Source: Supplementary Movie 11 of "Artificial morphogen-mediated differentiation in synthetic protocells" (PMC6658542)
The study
The authors use acoustic standing waves to form square arrays of coacervate micro-droplets (membrane-free droplets of the polycation PDDA and ATP) on PEGylated glass, as cell-free models of cells. They expose the arrays to chemical gradients of two "artificial morphogens", SDS (a surfactant) and POM (phosphotungstate, a polyanionic cluster), and examine the structure and function of the droplets.

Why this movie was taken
It tests enzyme function. The droplets were loaded with horseradish peroxidase (HRP). SDS was injected from the left and POM from the right (molar ratio 2.3; 70/30 µL of 50 mM). After 1 h the array was washed, and H2O2 and Amplex red were mixed evenly across it and left unstirred. HRP converts non-fluorescent Amplex red to resorufin, shown in red. Single-panel fluorescence microscopy; no clock or scale bar is visible in the first and last frames. Droplets were formed about 110 µm apart, centre to centre. Frame interval and total time are unknown; the related figure covers 300 s.

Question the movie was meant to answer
How does the resorufin signal change over time, and how does it compare at different positions across the array?

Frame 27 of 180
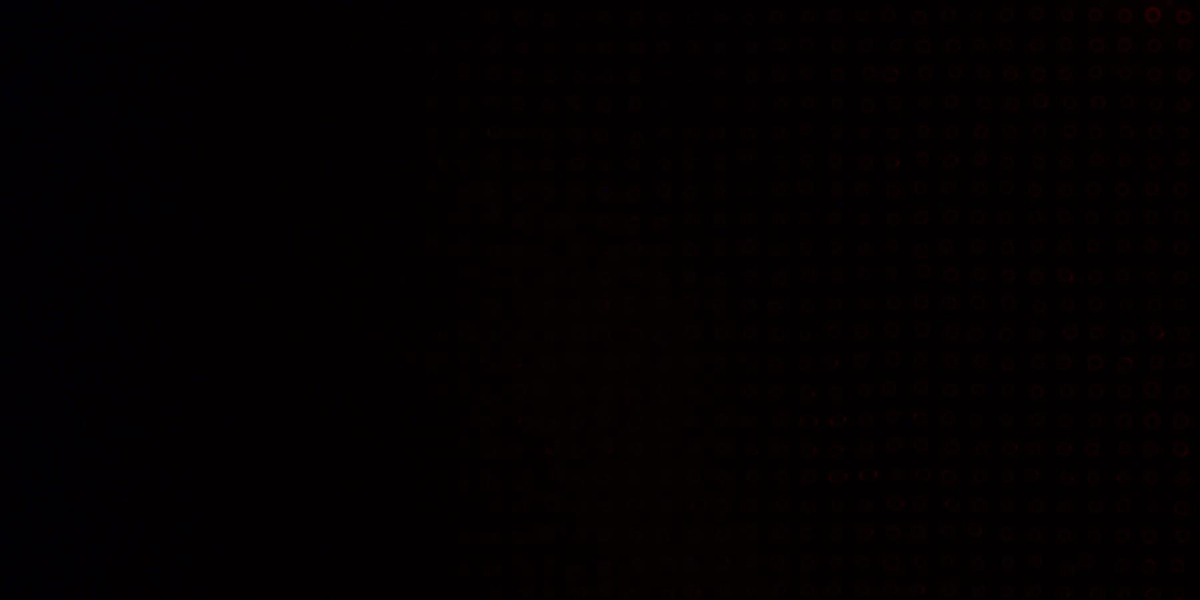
The protocells here are PDDA/ATP coacervate droplets, membrane-free compartments held together by attraction between the polycation and ATP. They carry HRP, which uses H2O2 to oxidise Amplex red to fluorescent resorufin, so signal reports product made and retained minus product lost by diffusion. SDS and POM, arriving from opposite sides, both bind PDDA and compete with ATP. In related work, POM turns such droplets into vesicles with a POM/PDDA membrane, a coacervate layer beneath it that holds the enzyme, and a watery lumen (PMC6941959). In the companion bright-field movie of this gradient, protocells nearest SDS become large, pale vesicles rather than disappearing. The test is whether position, and hence structure, sets enzymatic output when substrate is supplied evenly.

HRP has started working: the field is dark at frame 1, and rows of droplets are faintly visible by about frame 10. By frame 27, with strong brightening, droplets can be made out from the POM end through the middle of the field. Signal falls steadily along the way, to roughly a third in the middle, and is highest in one POM-side corner. None can be discerned in the third nearest SDS. Many droplets are rim-bright, consistent with enzyme or product in a coacervate layer around a lumen. The haze over the SDS-facing part of the visible array is too faint and blocky to read as released product.

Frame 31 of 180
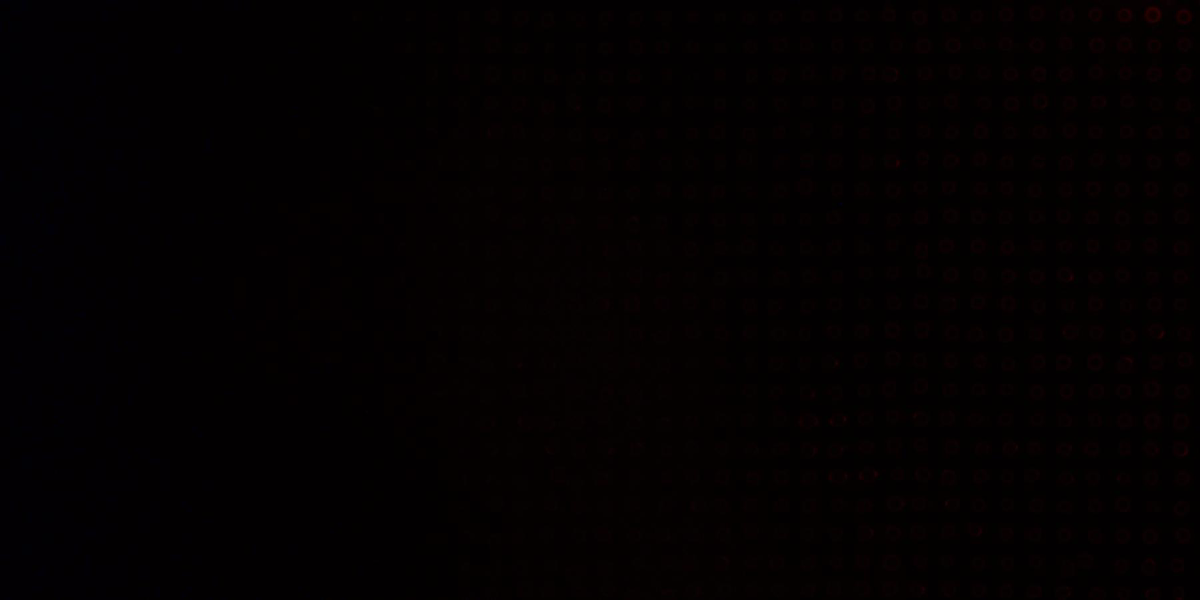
HRP is in the opening phase of turnover, and resorufin is already rising measurably in the protocells. Droplets toward the POM source gain roughly a quarter in signal over four frames (about 7 s if the movie spans 300 s), and the far corner stays strongest. Mid-array droplets are dimmer but rise too, so the ranking by position has not changed. Rims stay brighter than centres near the POM source, so product or enzyme still appears concentrated in the outer layer.

The diffuse signal over the SDS-facing part of the visible array also strengthens and reaches past the last discernible droplets. A trend in one direction suggests some real product in the medium, but it amounts to only one or two brightness steps of the compressed video, and its blocky boundary marks where one of those steps is crossed. It is therefore not a diffusion front whose speed can be measured. Resorufin leaking from droplets is the simplest source, since the wash before substrate should have removed most HRP set free earlier. The region nearest the SDS source still shows no droplet-associated product.

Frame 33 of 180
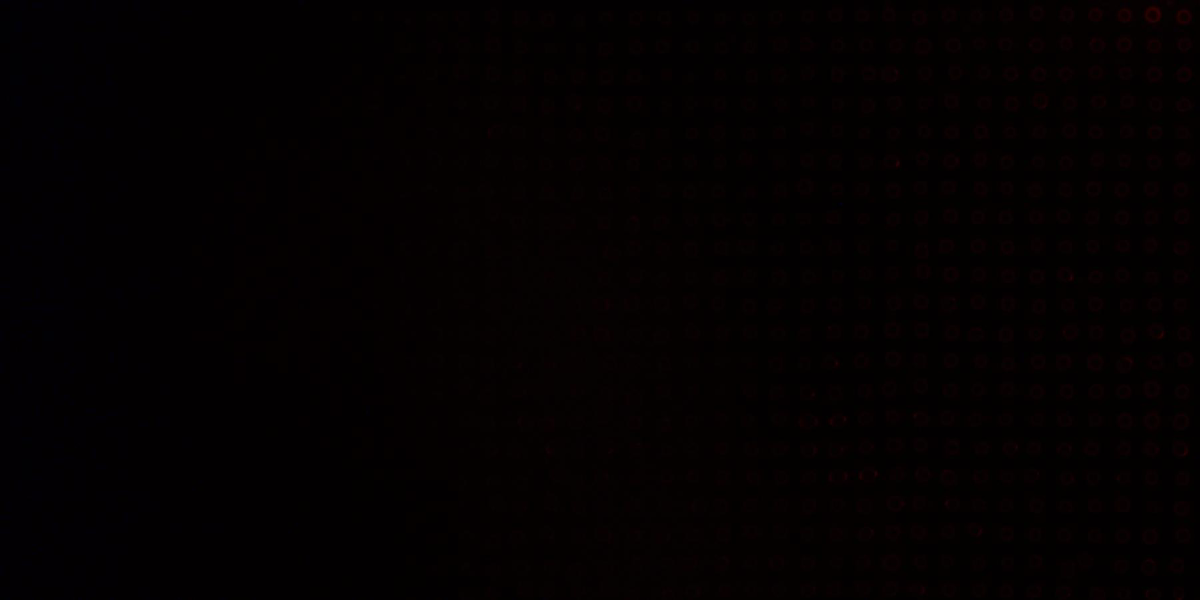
HRP turnover continues at the same pace, and the ranking by position holds. Droplets toward the POM source gain a little under a tenth over these two frames, in line with the preceding rise, keep their rim-weighted resorufin signal, and remain strongest in the far corner. Mid-array droplets stay fainter.

In the medium on the SDS-facing side, patches of very weak signal now reach roughly two droplet spacings closer to the SDS source, still with no droplets discernible among them. If the movie spans the figure's 300 s, two frames last about 3 s, during which a small dye such as resorufin would diffuse only tens of micrometres, less than one spacing. Diffusion from the array is therefore unlikely to explain this step. More probably, a shallow, slowly rising signal is crossing a detection step of the video. Bulk flow or stray light remains possible.

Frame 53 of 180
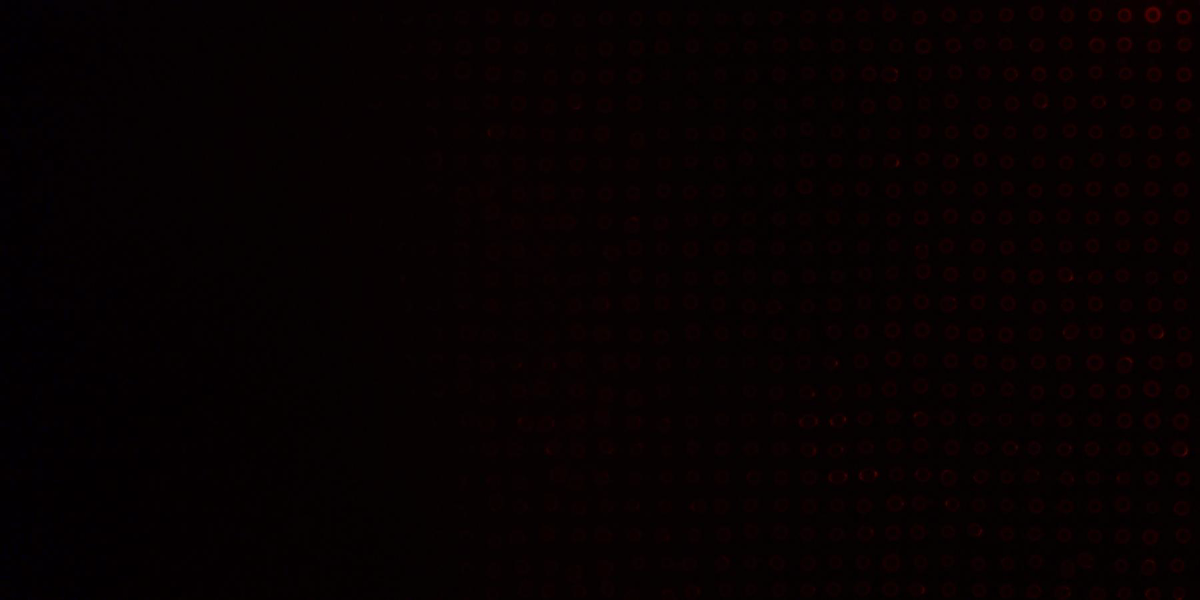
HRP has now raised resorufin in every zone of the visible array. Over about 33 s (if the movie spans 300 s), droplets near the POM source gain about three quarters in signal, and mid-array droplets roughly double. The middle keeps its place at about a third of the POM-end signal, so these protocells are not late starters: they were already weakly active, and the whole array is scaling up together. That fits a capacity fixed before the assay, either less active HRP or poorer product retention in the middle, rather than a delay in substrate arrival.

Droplet signal does not fade evenly toward SDS. It is nearly level across much of the middle, then drops steeply over about three or four columns at a fairly consistent edge, with only isolated faint arcs in line with the rows just beyond. Very faint diffuse signal reaches almost to the SDS end. It advances about eight spacings in this interval, much too fast for dye diffusion alone, which favours a broad rise crossing a detection step, although flow or stray light remains possible.

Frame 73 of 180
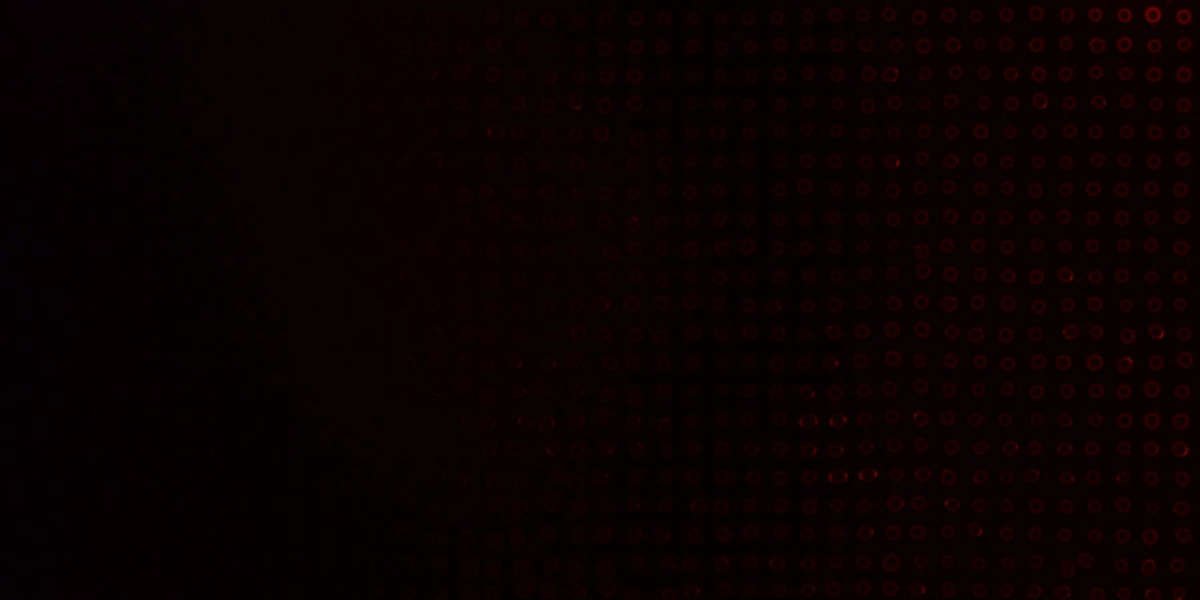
HRP keeps converting substrate, and product rises in both the droplets and the medium. Droplets toward the POM source gain about half again, mid-array droplets gain about as much in proportion, and nobody changes rank. Rims stay brighter than centres. A few droplets carry bright spots or crescents that stay put, probably uneven coacervate holding enzyme or product; in the companion bright-field movie, balloon-shaped protocells carry just such a crescent, where the coacervate layer is pushed to one side.

The medium brightens about equally around the SDS-facing edge and between the POM-end droplets, and stays somewhat darker between mid-array droplets. Two sources are therefore possible: leakage from the most active protocells, and something local at the SDS-facing edge, such as poorly retaining droplets. The differences are only a few steps of the compressed video, however, so the dark middle may be partly an encoding effect. The SDS-ward boundary is oblique and again moves too fast for dye diffusion if the movie spans 300 s, supporting a broad rise crossing another step. The far SDS end remains nearly dark.

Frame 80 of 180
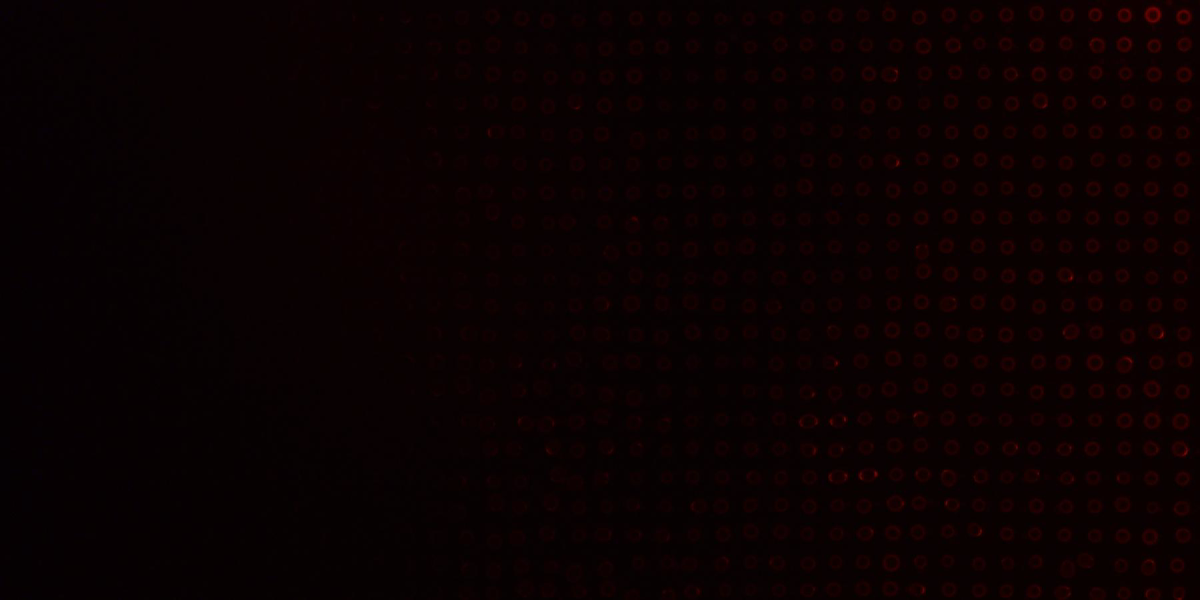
The protocells continue the same HRP turnover, with no new phase or change in ranking. Droplets toward the POM source gain about 7% over these seven frames (about 12 s if the movie spans 300 s), and mid-array droplets gain a similar fraction, close to the preceding pace. The far corner stays strongest. Rims and fixed bright crescents persist, so the coacervate layer still holds product or enzyme without visible reorganisation.

In the medium, weak diffuse signal extends about two spacings further toward the SDS source, keeping its oblique boundary, while the level at the SDS-facing edge itself hardly changes. A broad, shallow rise crossing a detection step explains this better than release from that edge; flow or uneven background is not excluded.

The faint outlines of the weakest droplets are limited by contrast and compression, and their average signal rises slightly, so nothing here indicates dissolution. Nearest the SDS source there is still no clear droplet-associated product.

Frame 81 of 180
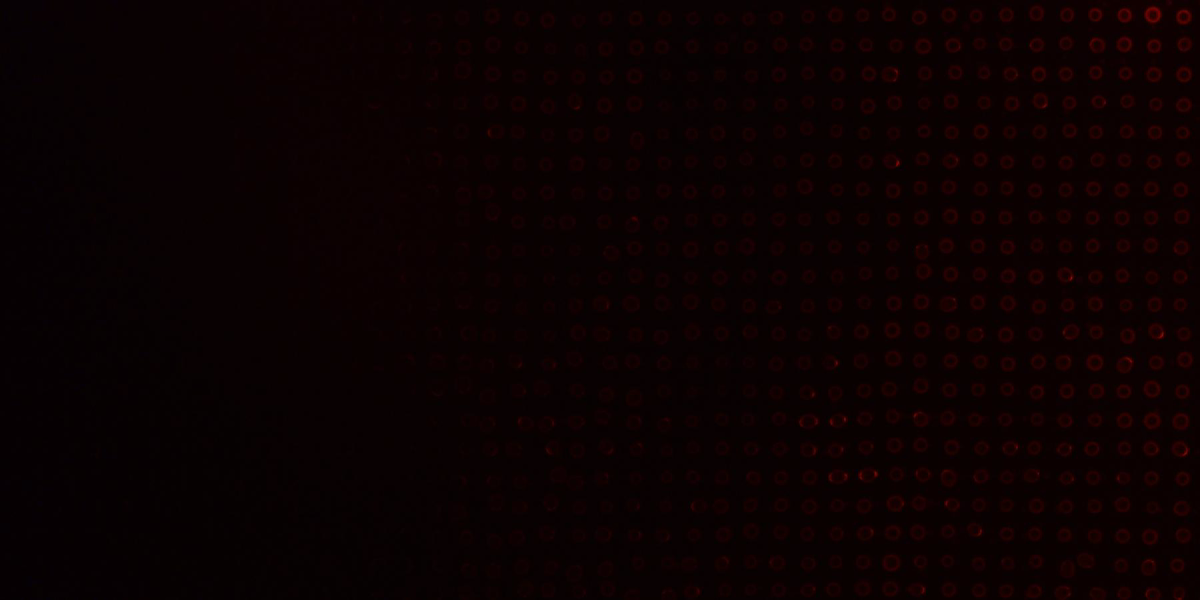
HRP activity shows no new step here. All the protocells brighten by about 6% in this single frame (about 1.7 s if the movie spans 300 s), several times the usual gain near the POM source, but the jump is shared across most of the array, whatever the droplet's activity, and the medium brightens with it. A reaction would not accelerate everywhere at once, so the video encoding was probably refreshed, showing a slow rise that had already built up. Rank, rims and bright crescents are unchanged.

The same refresh brings the faint diffuse signal one to two droplet spacings (roughly 110 to 250 µm) closer to the SDS source. Resorufin would diffuse only a few tens of micrometres in that time, so product has not travelled this distance. The darker medium between mid-array droplets also largely fills in at once, so much of that dark gap, and of the apparent peak at the SDS-facing edge, was an encoding effect and not evidence of local release there. The region nearest the SDS source still has no clear droplet-associated product.

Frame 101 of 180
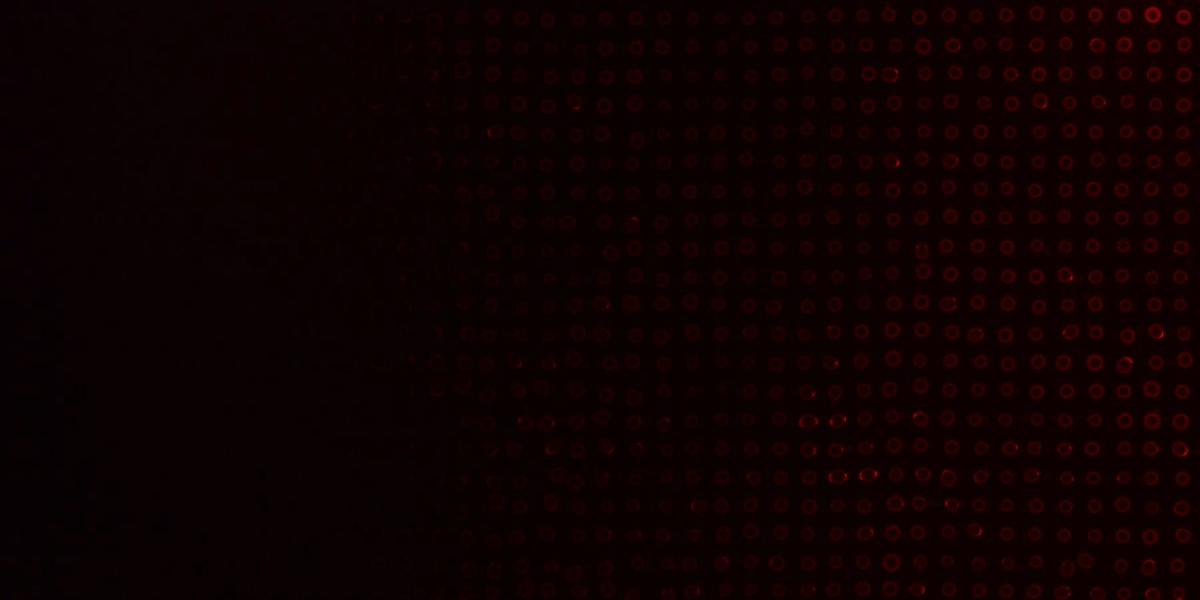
HRP is still turning over steadily, with no burst or plateau. Over about 33 s (if the movie spans 300 s), protocells toward the POM source gain roughly a quarter in resorufin signal, mid-array droplets gain a quarter to a third, and rank holds. Mid-array droplets stand out more clearly as rims, and the bright crescents stay fixed, so the coacervate layer still holds product or enzyme without visible rearrangement.

At the SDS-facing edge, the weakest droplets resolve into faint rings and arcs, and the columns just beyond, still very dim, also strengthen. The fall in activity is therefore steep, but some protocells persist beyond it and hold a trace of product. This fits the companion movie, where droplets near SDS become vesicles rather than vanish.

Very weak diffuse signal now covers most of the SDS side, and the medium between POM-end droplets is brighter than anywhere else. Leakage from active protocells could explain the POM-end excess. The background rise everywhere could also include slow oxidation of Amplex red by the imaging light, which is known to occur once some resorufin is present (PMC7954804).

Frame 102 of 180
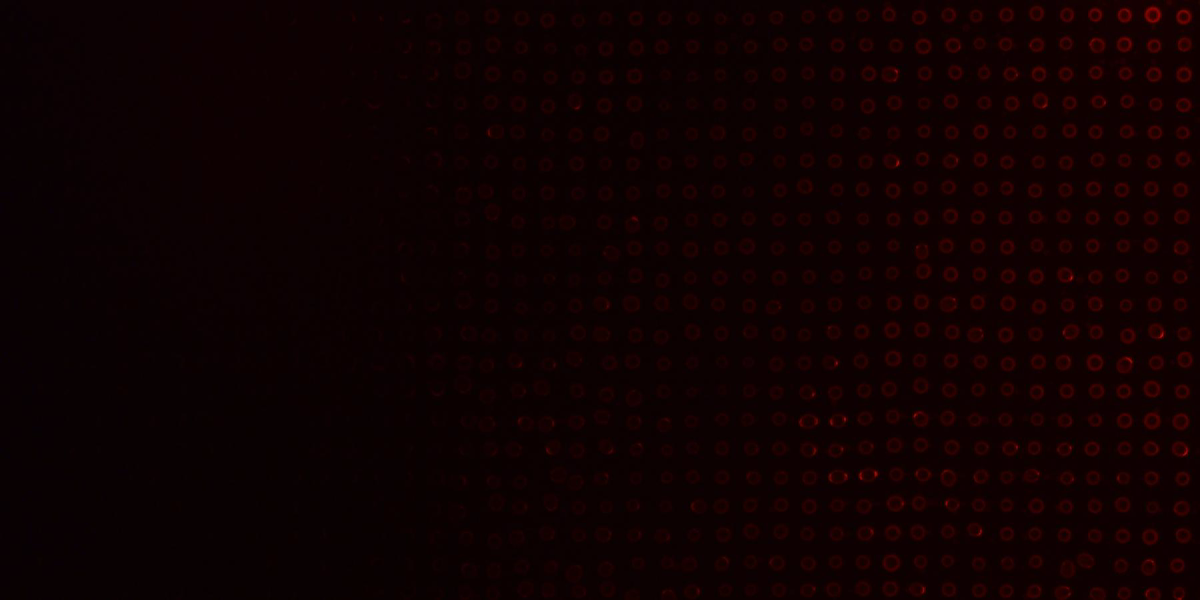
HRP turnover shows no real change over this single frame, about 1.7 s if the movie spans 300 s. Protocells toward the POM source and in mid-array all brighten together by about 7%, and the medium brightens too. A jump of that size, shared by strong and weak protocells, is probably another encoding refresh rather than a burst of activity. Rank, rims and fixed crescents are unchanged, and the faint rings at the SDS-facing edge keep their places.

In the medium near the SDS source, the last dark patches mostly fill in to the same barely detectable level. Resorufin could not cross that area in one frame, so this belongs to the same refresh.

The array was washed before substrate was added, so most HRP freed earlier by SDS should have been removed. Product leakage or a general background rise is therefore the more plausible source of medium signal, unless some enzyme remained or kept leaking afterwards.

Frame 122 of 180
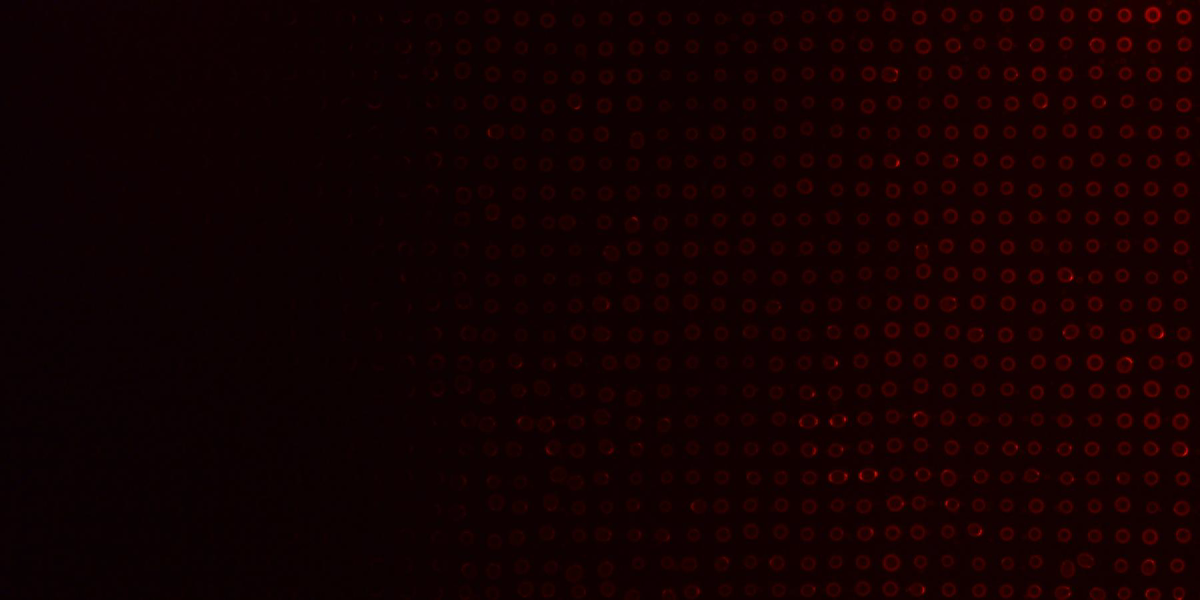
HRP continues its steady turnover, and protocells in every visible zone gain about a quarter in resorufin over about 33 s (if the movie spans 300 s), with no burst or plateau. Because strong and weak protocells grow by nearly the same fraction, the middle stays at about a third of the POM-end signal while the absolute gap widens. That is what a fixed capacity in each protocell would give. The crescents persist, so product build-up needs no visible rearrangement.

Beyond the SDS-facing edge, more faint arcs in line with the rows persist, one to several columns out. Together they brighten by about two fifths and are almost twice as strong on the side of the brightest corner. Weakly active or poorly retaining protocells therefore survive out there. Nearest the SDS source, none are clearly discernible.

The medium is brightest between the POM-side droplets, which favours product leaking from these active protocells, though out-of-focus glow could add to it. It also rises, more modestly, at the SDS end, where almost no droplet signal accompanies it, so a general background rise is probably included.

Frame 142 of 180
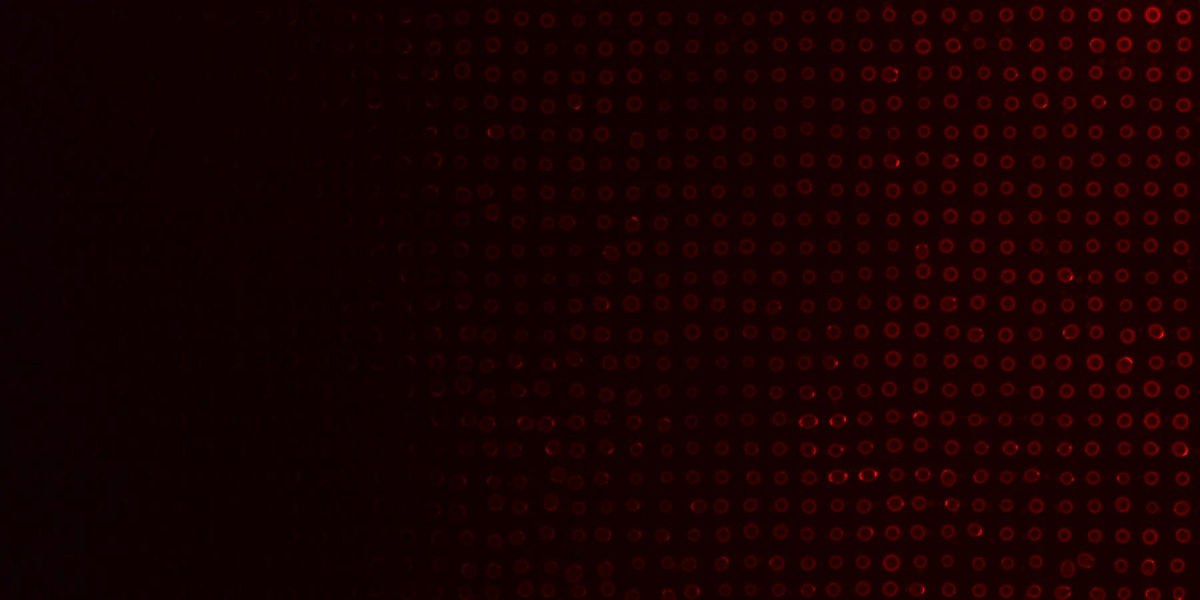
HRP is still turning over without a plateau, so neither substrate depletion nor enzyme inactivation visibly limits the protocells yet. Resorufin rises by about a fifth near the POM source and by 20 to 25% in mid-array over about 33 s (if the movie spans 300 s), and the rate near POM is no lower than before. The ranking holds. Mid-array droplets also show mainly rims, so position sets how much product they make or hold more than where they hold it. Their centres are relatively fuller, at about 40% of the rim signal against less than 30% at the POM end, which could mean less complete hollowing or more overlap from tilted shells.

Beyond the SDS-facing edge, faint arcs in line with the rows grow in number and by about two fifths in signal, again mostly on the bright-corner side. Very faint ones now extend many columns toward the SDS source, so protocells or their remnants are still in place there with traces of product.

Medium signal strengthens at the POM end and extends toward mid-array. This fits leakage from the most active protocells, although out-of-focus glow remains possible.

